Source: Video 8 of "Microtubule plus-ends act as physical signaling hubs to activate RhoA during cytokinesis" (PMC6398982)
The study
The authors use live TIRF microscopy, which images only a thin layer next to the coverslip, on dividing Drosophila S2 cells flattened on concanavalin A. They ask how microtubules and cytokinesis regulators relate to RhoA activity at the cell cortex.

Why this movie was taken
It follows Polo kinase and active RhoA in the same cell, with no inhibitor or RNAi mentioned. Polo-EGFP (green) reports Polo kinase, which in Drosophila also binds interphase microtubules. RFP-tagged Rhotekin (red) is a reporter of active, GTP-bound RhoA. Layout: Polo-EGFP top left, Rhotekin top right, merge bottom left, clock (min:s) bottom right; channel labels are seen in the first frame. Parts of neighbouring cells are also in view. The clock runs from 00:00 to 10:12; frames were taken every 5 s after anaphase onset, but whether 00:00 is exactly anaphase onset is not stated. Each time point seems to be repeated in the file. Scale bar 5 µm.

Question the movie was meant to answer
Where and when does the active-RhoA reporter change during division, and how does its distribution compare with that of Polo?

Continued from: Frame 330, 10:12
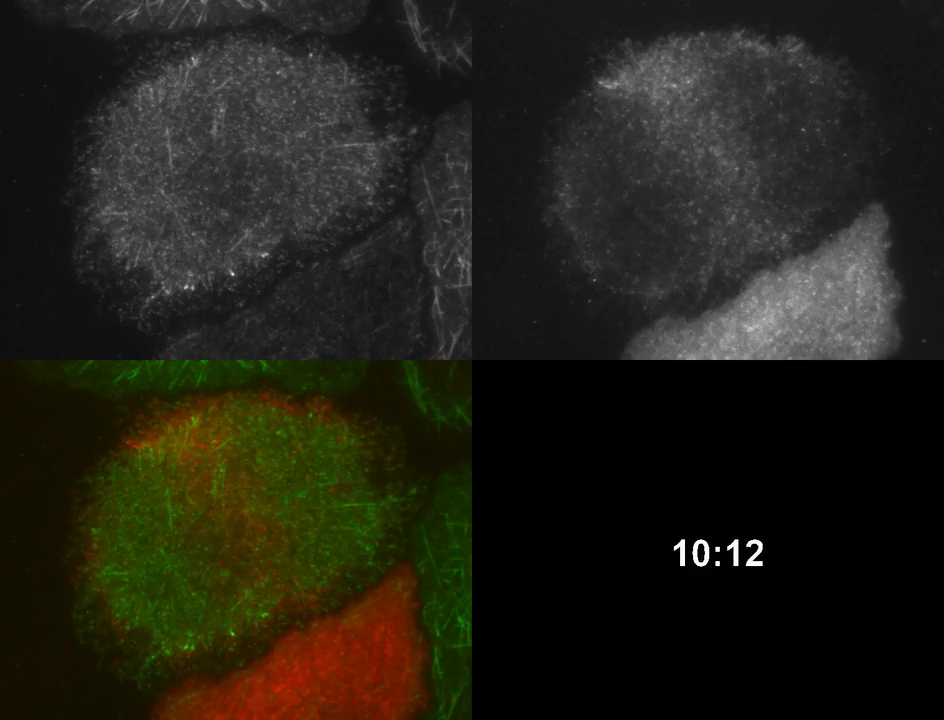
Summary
During cytokinesis, GEFs such as Pebble load RhoA with GTP at the equatorial cortex while GAPs switch it off, and active RhoA then drives contractile ring assembly. This cell began with RhoA activity in a broad, one-sided zone (00:00). It reshaped this into an arc, then an oblique band against one quiet domain (02:01–02:31). A second quiet domain cleared by about 03:06, leaving a nearly complete belt between two probable poles by 03:41–03:51. The belt then weakened, more than the non-dividing neighbour dimmed, while its upper rim stayed strongest, and it persisted to 10:12. From about 03:41 the Polo-rich cell body and its tips pulled inward at the equatorial edges, reaching about 2 µm at the upper rim and 1.2–1.7 µm on the edge facing the neighbour by 10:02, while the free margin of the older pole stayed still. A thin fringe was left behind, probably adherent membrane.

Polo was dispersed at first. From 01:15 it marked spots and short streaks at the margin, probably microtubule tips, at both equatorial and polar edges. A Polo line lay over the belt from about 06:26 until 07:01 and returned briefly and faintly later. From 08:37, and more by 10:02, Polo lines fanned through both polar domains, suggesting a return toward interphase-like lattice binding.

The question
The movie answers this partly. Active RhoA changes from a one-sided zone (00:00) to a band (02:11) and a belt (03:51), which fades but remains at 10:12. Polo does not share the belt: no Polo lines lie over it at 03:51, and at 10:12 Polo lines cross both quiet domains. At the margin the two are closer. At the first two sites examined, a Polo spot appeared by 01:15 and local Rhotekin rose above the flanking margin over the next 15–20 s or so. Later, the stretches of margin rich in Polo tips are broadly those rich in Rhotekin, though single tips are only slightly enriched and tips on the upper polar margin carry intermediate levels. Visible basal Polo is therefore not needed to see the belt, but may locally promote RhoA at the edge. Cause is untested here: there is no perturbation and TIRF misses deeper Polo. In a companion movie, Rhotekin faded after the Polo inhibitor BI 2536 while MKLP1 remained visible, though bleaching also contributes. Anaphase onset is not marked, but sampling quickens from 15 s to 5 s after 01:15, so it probably falls near then.

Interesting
1. The two polar domains become quiet at different times: one is clear by 02:11, the other only by about 03:06. An off-centre or tilted spindle might deliver inhibitory or activating cues unequally. The sequence is clear, the cause a guess. Imaging tubulin and centrosomes with Rhotekin in many cells would test it.

2. Polo shifts from marginal spots (03:51, 07:57) to lines along the lattice (10:12), while spots last mainly on the edge facing the neighbour. Polo's binding to Map205 on microtubules is restored at mitotic exit by PP2A-Tws (PMC11682627), which could explain this. Confidence is moderate; neighbouring microtubules do not sharpen, so focus is an unlikely cause. Co-imaging an EB1 tip marker, and depleting Map205 or Tws, would test it.

3. The margin pulls in most at the equatorial edges, where Rhotekin and Polo tips are both rich, and the RhoA-rich upper rim lasts longest. RhoA-driven myosin II there could contract the cell body away from adherent membrane; in a companion cell myosin light chain does accumulate along margins lined by Polo tips. Confidence is moderate, since peeling out of the TIRF layer could look similar. A membrane marker, a myosin II reporter and confocal stacks in this setting would distinguish these.

